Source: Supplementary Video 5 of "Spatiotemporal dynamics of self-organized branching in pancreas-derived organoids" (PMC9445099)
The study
The authors embed single primary mouse pancreatic ductal adenocarcinoma (PDAC) cells in floating collagen I gels, let them grow into multicellular organoids over about 13 days, and film them live at several ages to describe cell motion, shape and interaction with the matrix.

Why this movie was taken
It is part of the basic description of organoid growth, at a late age (day 11-12 after seeding). No drug treatment is mentioned. The main line comes from Ptf1a-Cre; Kras-G12D mice; the caption does not restate the genotype. Left panel: nuclei labelled with the live DNA dye SiRDNA (white). Right panel: bright field of the same field of view. Both are maximum projections of confocal stacks. One image every 10 min; the printed clock (hh:mm:ss) runs from 00:00:00 to 23:30:00. Scale bar 100 µm.

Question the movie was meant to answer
How do the cells and the shape and internal appearance of the organoid change, if at all, over about one day at this age, and where?

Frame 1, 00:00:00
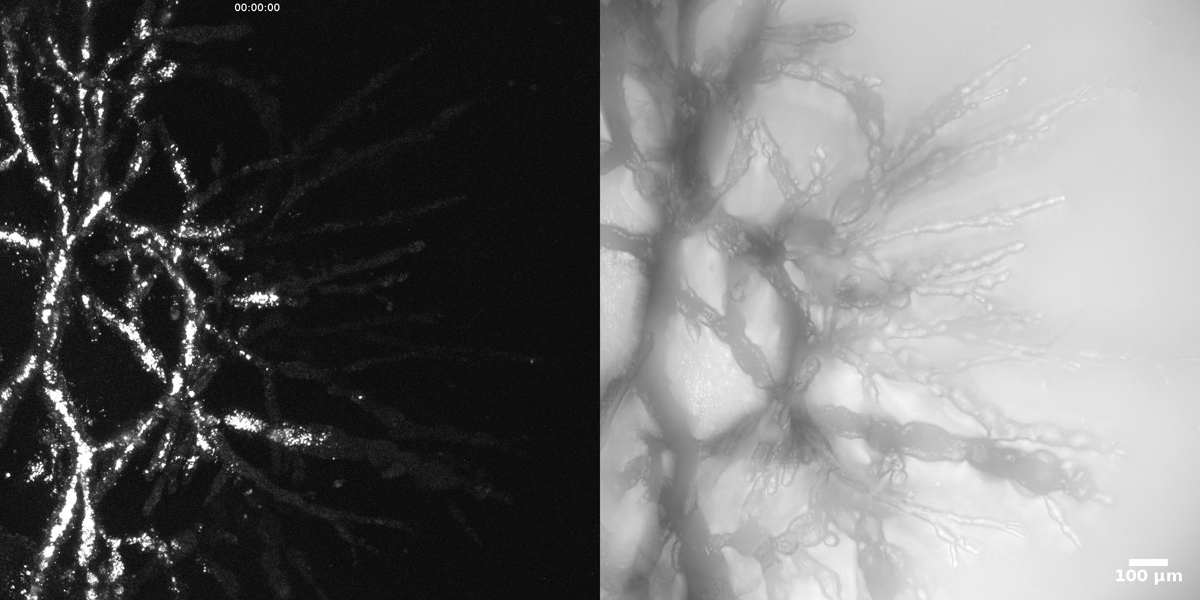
A single pancreatic cancer cell has, by day 11-12, built a branched epithelial organoid in a floating collagen I gel. Thick trunks join at nodes and carry thinner side branches, whose tips point outward into cell-free matrix. In such organoids, known from other work, branches first lengthen, then thicken, and solid cords later hollow out. Lumens arise either as clear pockets that swell with fluid or as dark, poorly translucent cavities opened by death of the cells along the branch axis (PMC11269295). SiRDNA reports DNA and bright field reports tissue outline and density, so the day-long film can test whether the organoid is still extending or now remodelling from within, and where.

At the start the branching architecture is already established. The outer branches are slender and often beaded, while one long lower branch has swollen, rounded segments. SiRDNA is very uneven. Dense bright puncta do not fill the cords but run along their axis, as a core roughly 30 µm wide in trunks and swollen segments that are about 100 µm wide; the cells forming the outer rim, and whole outer branches, stain only faintly. Many puncta look smaller than whole nuclei. A core of dying cells with condensed DNA inside a living wall would give this pattern, though uneven dye retention is also possible. One frame shows neither motion nor death.

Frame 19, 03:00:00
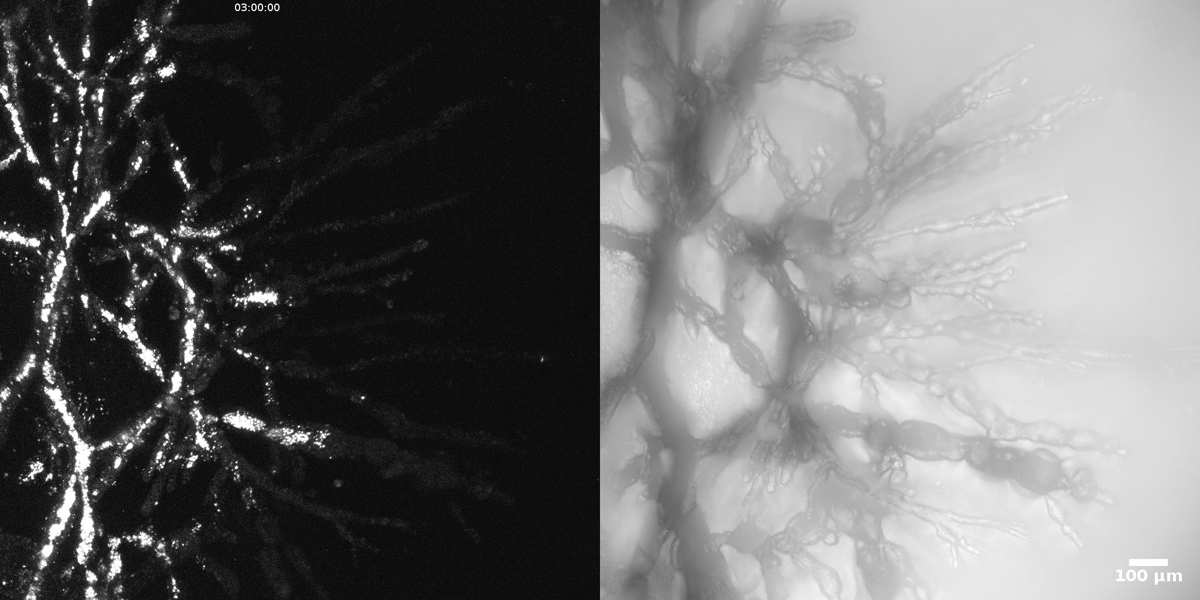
The organoid mostly holds its shape over these three hours. Its trunks, nodes and swollen lower branch keep their positions and outlines, with no new branch or clear widening. Elongation at the invasive front is slight: several slender tips end less than a cell length farther out, and a SiRDNA-positive spot at the end of one long, thin branch moves outward by roughly 20-25 µm, mostly in the first hour. This may be a leading cell, or debris carried along, advancing into the collagen; such small shifts do not yet establish steady invasion.

The clearer change is inside existing segments. The speckled core of the swollen branch grows denser close to the central node, and an oval bead at the root of the long upper outer branches gains its first small group of SiRDNA puncta, near its centre, while the nuclei around them stay faint. Puncta also become more distinct in a thin side branch descending beside the central node. The trunk clusters stay put, so this looks like cells changing in place. Local DNA condensation in dying central cells or continued dye uptake could explain it; no individual death or division can be resolved.

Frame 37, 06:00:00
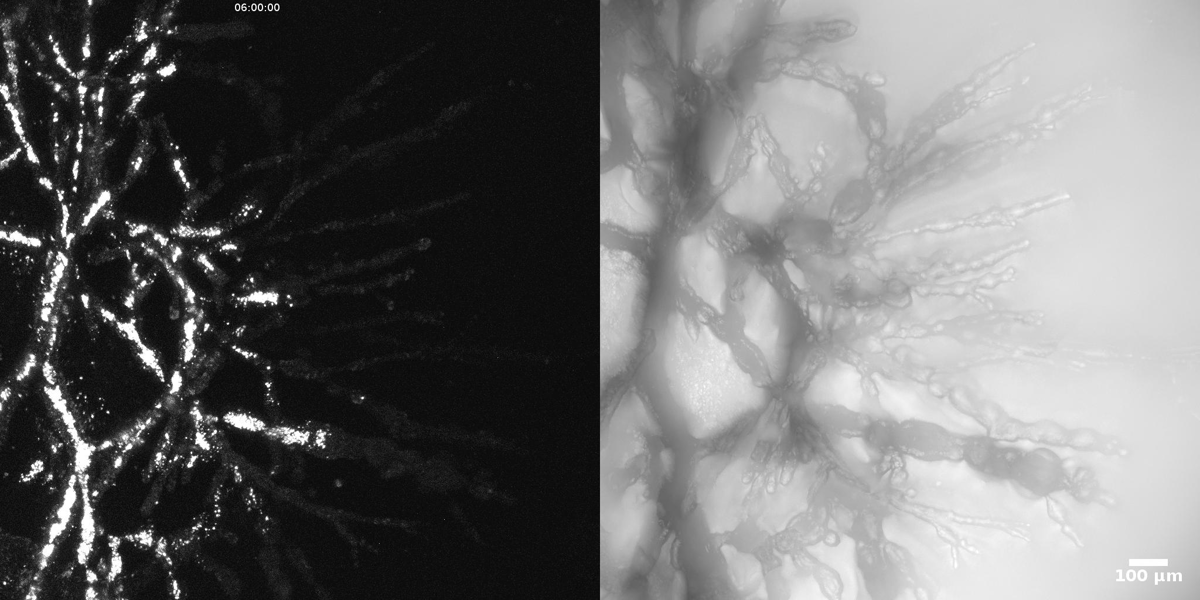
The organoid still keeps its outer plan: its trunks, nodes and the swollen lower branch hold their outlines, and no branch is added or clearly widened. The invasive front has almost stalled, with most slender tips ending within about a cell length of where they were. The SiRDNA-positive spot on the longest thin branch fades within the first hour or so and barely advances, which weakens the case for steady invasion there. Fading could mean debris breaking up or a cell leaving the imaged depth.

Inside, the oval bead at the root of the long upper outer branches keeps changing. Its SiRDNA puncta multiply in the middle while its rim stays faint, and its interior turns slightly darker and more uniform in bright field. Puncta also grow more distinct in the thin side branches below the central node, and the speckled segment of the swollen branch looks more compact, while the trunk clusters stay in place. Puncta and darkening together in the middle of a bead would fit central cells dying ahead of a dark lumen, as described in such organoids (PMC11269295), but dye accumulation alone cannot yet be excluded and no cavity is resolved.

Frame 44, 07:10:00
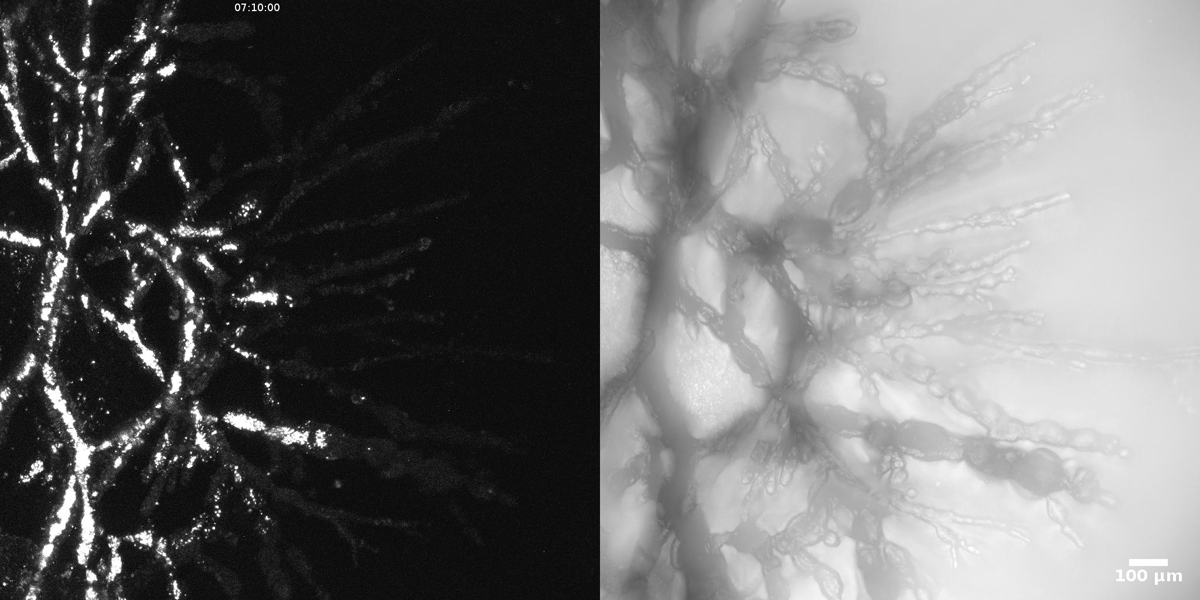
The organoid stays in its quiet phase, with no clear change over this 70-minute interval. Its trunks, nodes and swollen lower branch keep their outlines, and the slender tips at the invasive front end essentially where they did at 06:00. The beads along these branches also hold their places, so neither coordinated cell streaming nor widening of the cords is evident on this timescale.

SiRDNA-labelled material remains locked in the same trunk and proximal segments, including the bright base of the swollen branch, while the outer branches stay faint. This argues against rapid transport or release of that material, but does not tell dying cells from uneven dye uptake. The swollen segments neither inflate nor collapse, so any lumen inside them is at a steady volume or filling too slowly to see here. Quiet outlines do not mean quiet cells: cells could still rearrange or divide within the cords, below what this view resolves.

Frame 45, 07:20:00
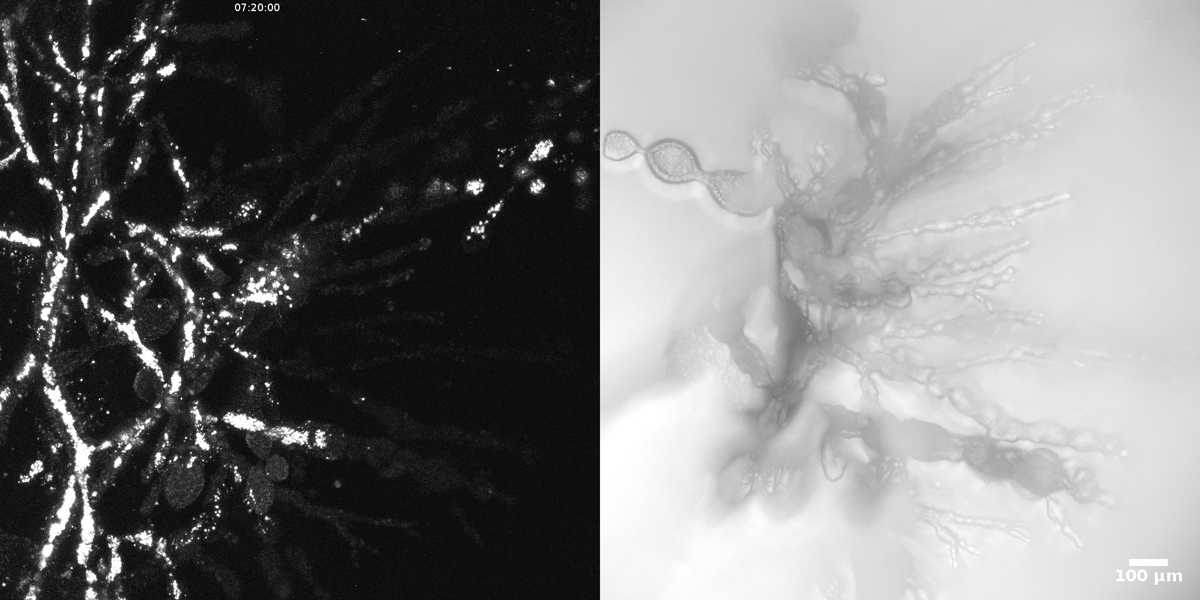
The organoid almost certainly has not remodelled here: tissue spanning hundreds of micrometres cannot vanish or grow within 10 minutes. Its main trunk seems to dissolve in bright field, yet SiRDNA clusters outline that same trunk exactly as before, and most outer branches keep their places. The likeliest cause is a jolt of the floating gel or stage partway through the stack, so the maximum projection merges two views: bright gel hides dark trunks, while labelled DNA from both views adds up. A sudden release of gel tension is possible, but the unmoved trunk clusters make it unlikely.

The newcomers are still informative. A chain of smooth, thin-walled swellings, roughly 80-140 µm across, and several faintly stained round bodies look cyst-like, probably lumen-bearing segments from elsewhere in this organoid or from a neighbour. They did not form in this interval. The new bright puncta beyond the outer branches likewise probably arrived with the second view, so they are not evidence of invasion or cell death.

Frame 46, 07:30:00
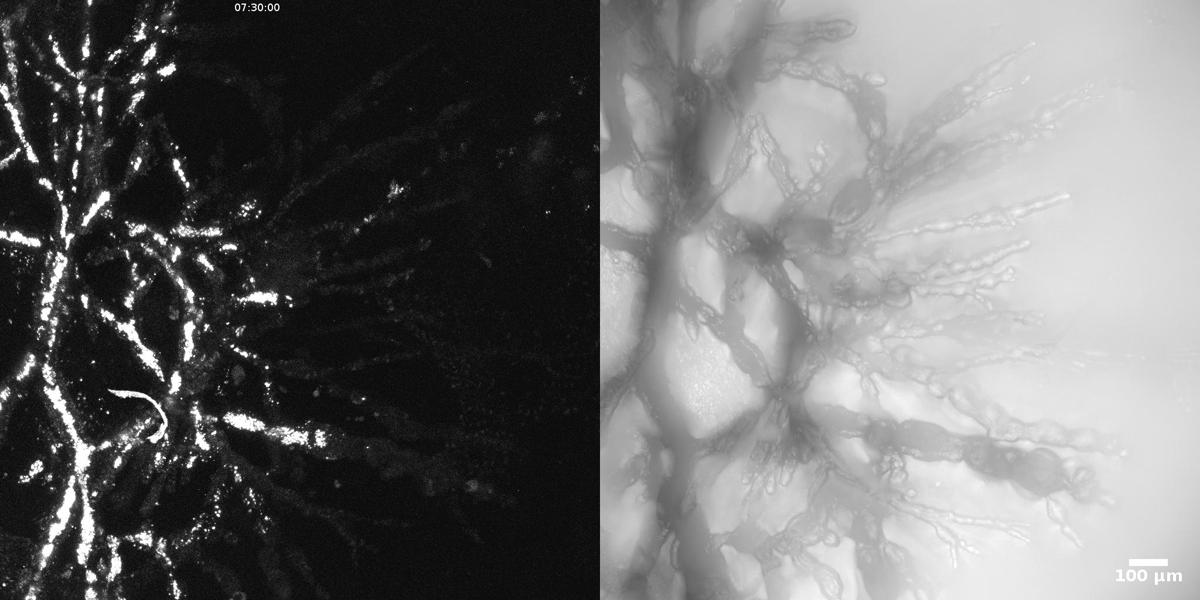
The organoid is intact: trunks, nodes and the branches bridging them are back in bright field where they were at 07:10, and the slender tips end at the same places. Tissue of this size could not dissolve and regrow within 20 minutes, so this return supports a brief displacement of gel or stage. A real release of gel tension would probably have left the branches recoiled or bent, and they are not. The chain of cyst-like swellings and most of the faint round bodies are gone, so they belonged to the second view and say nothing about lumens opening in these branches.

SiRDNA clusters keep their trunk and proximal positions. One newcomer is a smooth, curved, SiRDNA-bright strand beside the lower trunk, roughly 200 µm long. It is far too long for a nucleus and has no clear bright-field counterpart, so it is probably a drifting fibre or dye-binding debris, perhaps DNA shed by dead cells, rather than a new branch.

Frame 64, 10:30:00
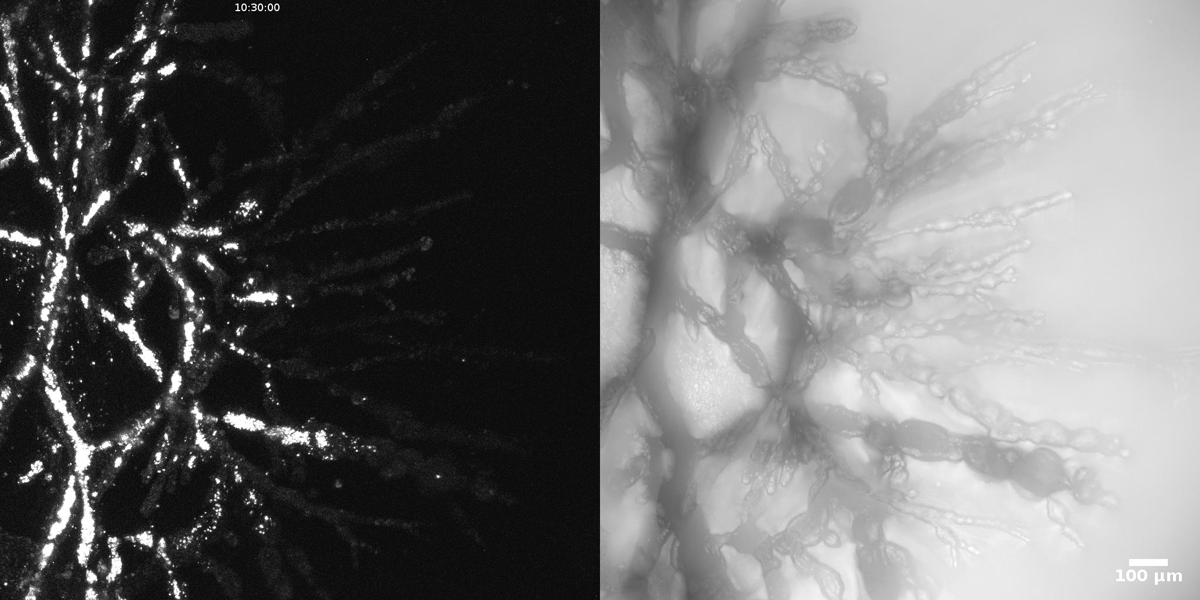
The organoid's living architecture was unharmed by the brief displacement: trunks and nodes keep their positions over three hours, and the slender tips stop where they did, so the branches hardly invade. The curved SiRDNA-bright strand is gone by 07:40 without leaving a gap in any branch, which supports loose debris rather than tissue.

The slow change is inside the cords. The oval bead at the root of the long upper outer branches fills further with SiRDNA puncta in its middle, and the thin side branch above the swollen one becomes more clearly beaded. A few puncta appear just beyond the bright base of the swollen branch, and one compact spot, new at about 09:00, sits alone in its far swelling; both could be condensed DNA in dying cells. In bright field the curved upper branch, the swollen branch and a short branch near the lower edge all become slightly darker, before most of these segments gain many puncta. The slender outer branches change little in either signal, so general dye uptake does not explain the pattern. The bright clusters do not shift, so cells are not carrying that material along the branches.

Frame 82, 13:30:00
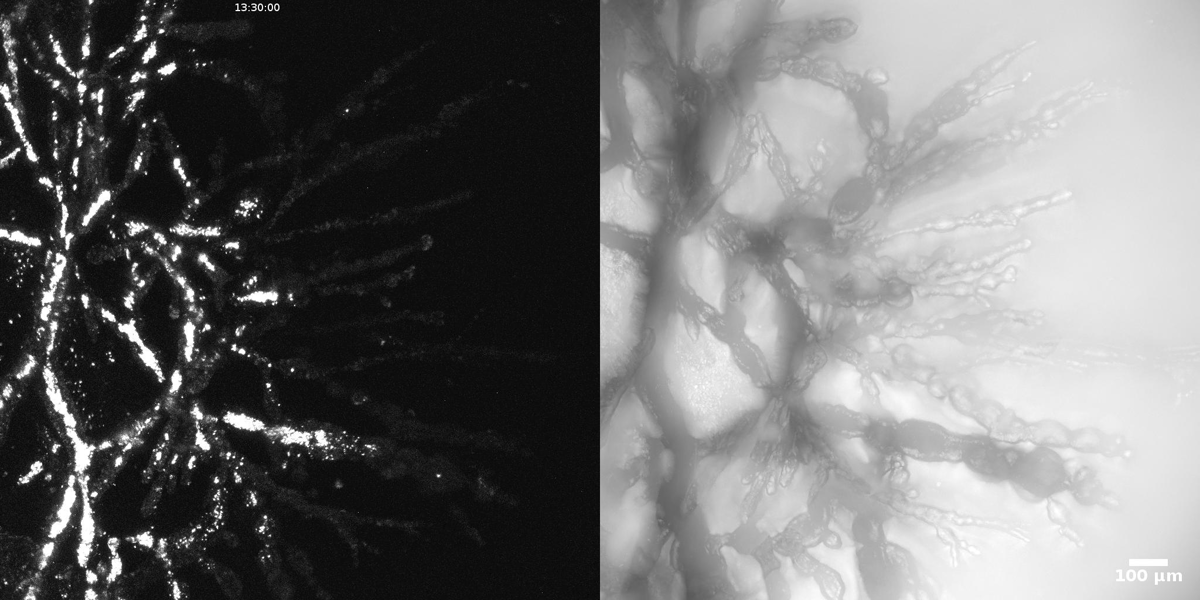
The organoid's plan is stable, but several middle branch segments are visibly darkening. Trunks and nodes hold their positions, and the slender tips gain at most about 5 µm in three hours. Meanwhile the beads of the curved upper branch, which began as clear pockets between dark outlines, are turning evenly grey, and the swollen lower branch and a short branch near the lower edge lose light too, while slender outer branches nearby stay as clear as before. In such organoids this loss of translucency accompanies death of the central cells before a dark lumen opens (PMC11269295); thicker tissue could add to it. In the swollen branch the notches between neighbouring segments also look slightly shallower, too little to establish fusion.

SiRDNA begins to follow: scattered puncta appear in the near part of the curved branch and in the short lower branch. A compact bright spot is visible on an upper outer branch by about 12:00 and stays there through 13:30. Condensed DNA in a dying cell would fit; a dividing cell would more typically separate its chromosomes and dim within about an hour, though this spot is too small to identify. The isolated spot in the far swelling also persists without moving.

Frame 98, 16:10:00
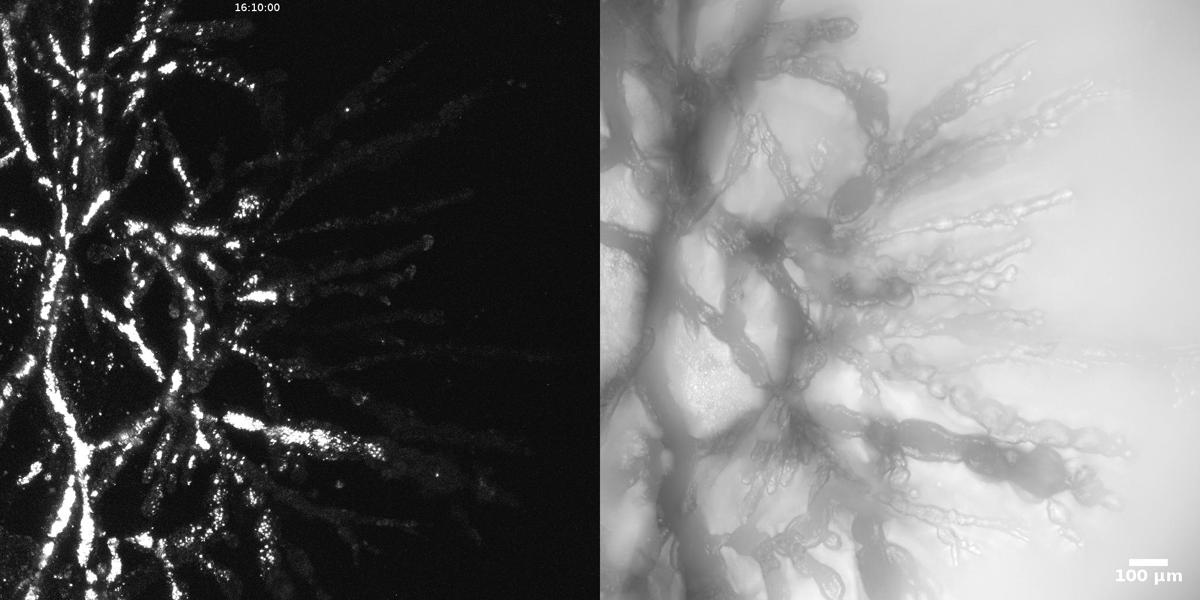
The organoid's outer shape is still static, but a change inside its branches is now spreading outward from the trunks. SiRDNA puncta multiply along the curved upper branch, where the outermost ones jump some 70 µm farther from the trunk, in the far half of the speckled stretch of the swollen lower branch, and in a short branch near the lower edge. Trunk clusters stay put and new spots appear among older ones, so this looks more like cells changing in place than a column of cells migrating. The same segments keep darkening in bright field.

In the swollen branch a compact group of puncta builds up at the junction with the next swelling and stops there. That next swelling has itself grown darker, yet its nuclei stay faint, so darkening runs ahead of the SiRDNA change by hours. Slender outer branches barely change in either signal. Central cells dying and condensing their DNA would link the two changes best, with thickening or altered dye retention as further contributors; no open cavity is resolved and outlines neither swell nor shrink measurably. The compact spot on the upper outer branch has now lasted about four hours, arguing against mitosis.

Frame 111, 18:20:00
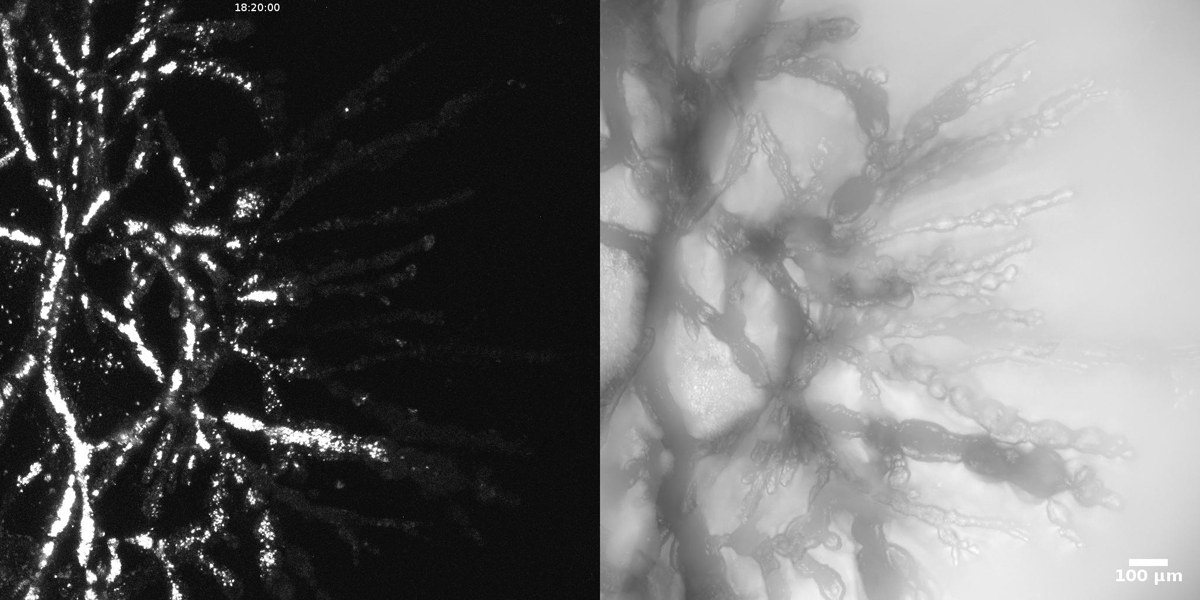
The organoid's architecture still holds while the inner change both densifies and advances. SiRDNA puncta pack more closely in the near part of the curved upper branch, and a few weak ones now enter its dark far swelling, which had darkened hours before. Puncta also become denser in the thin branch descending beside the swollen one and in the short branch near the lower edge, and a first scattering appears in a bead on a neighbouring side branch. Inside the swollen branch, by contrast, the dense front stays at the same junction for over two hours. Segments therefore change at different times, as they would if the cells in each matured, or died, on their own schedule.

The isolated spot in the far swelling of that branch dims, splits into smaller spots and shifts about 30 µm back toward the trunk between about 16:30 and 18:20. A dying nucleus breaking up inside soft or already loosened contents would fit, though two unrelated spots cannot be excluded. The compact spot on the upper outer branch persists beyond six hours, as condensed DNA or trapped debris would. In bright field the changing segments darken a little more without visibly inflating, and the slender tips gain no measurable ground.

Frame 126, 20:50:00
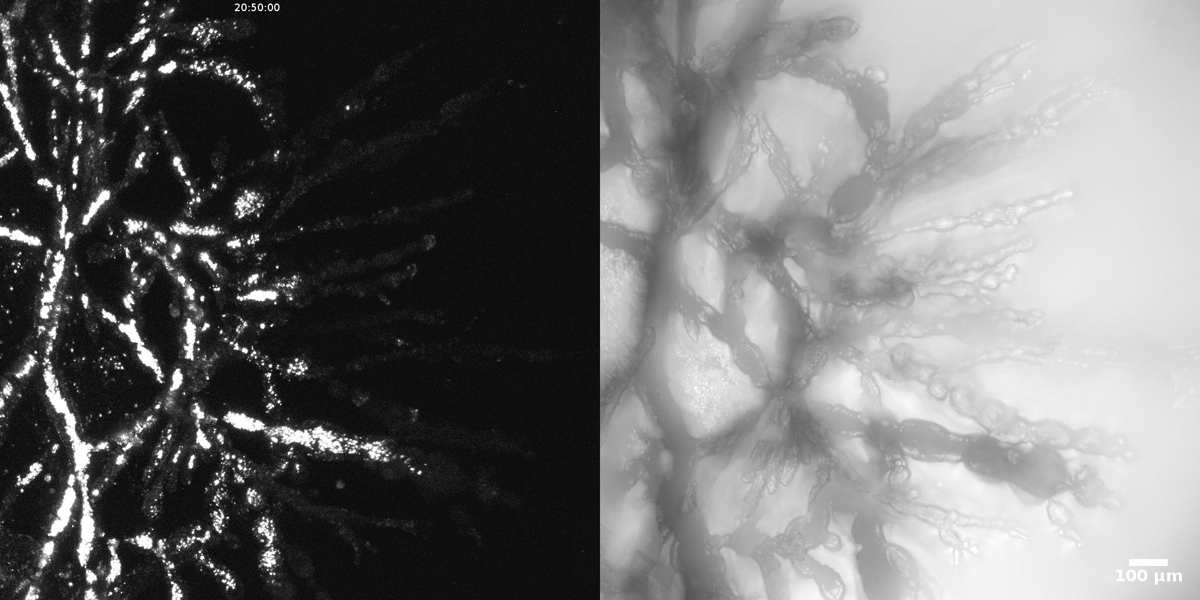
The swollen branch is now changing beyond the junction where its dense core had stopped. The dense SiRDNA front itself hardly moves, but a sparse string of puncta brightens ahead of it along the middle of the next swelling, reaching roughly 100 µm past the junction. A few weak spots were already there; they strengthen from about 18:30 on, close to where they first appeared. This favours cells changing in place over cells or debris moving down the branch. A bead on a neighbouring side branch likewise fills from scattered specks into a compact central cluster, and the curved upper branch gains puncta in its far swelling.

Each of these segments had turned darker in bright field before its puncta appeared. That order, and puncta that sit in the middle of a segment within a faintly stained rim, fit the death of a central cell population that hollows solid branches in these organoids (PMC11269295). Loss of dye efflux or of membrane integrity in central cells could also raise SiRDNA, and no marker here reports death. No swelling visibly opens, and the slender tips stay nearly put.

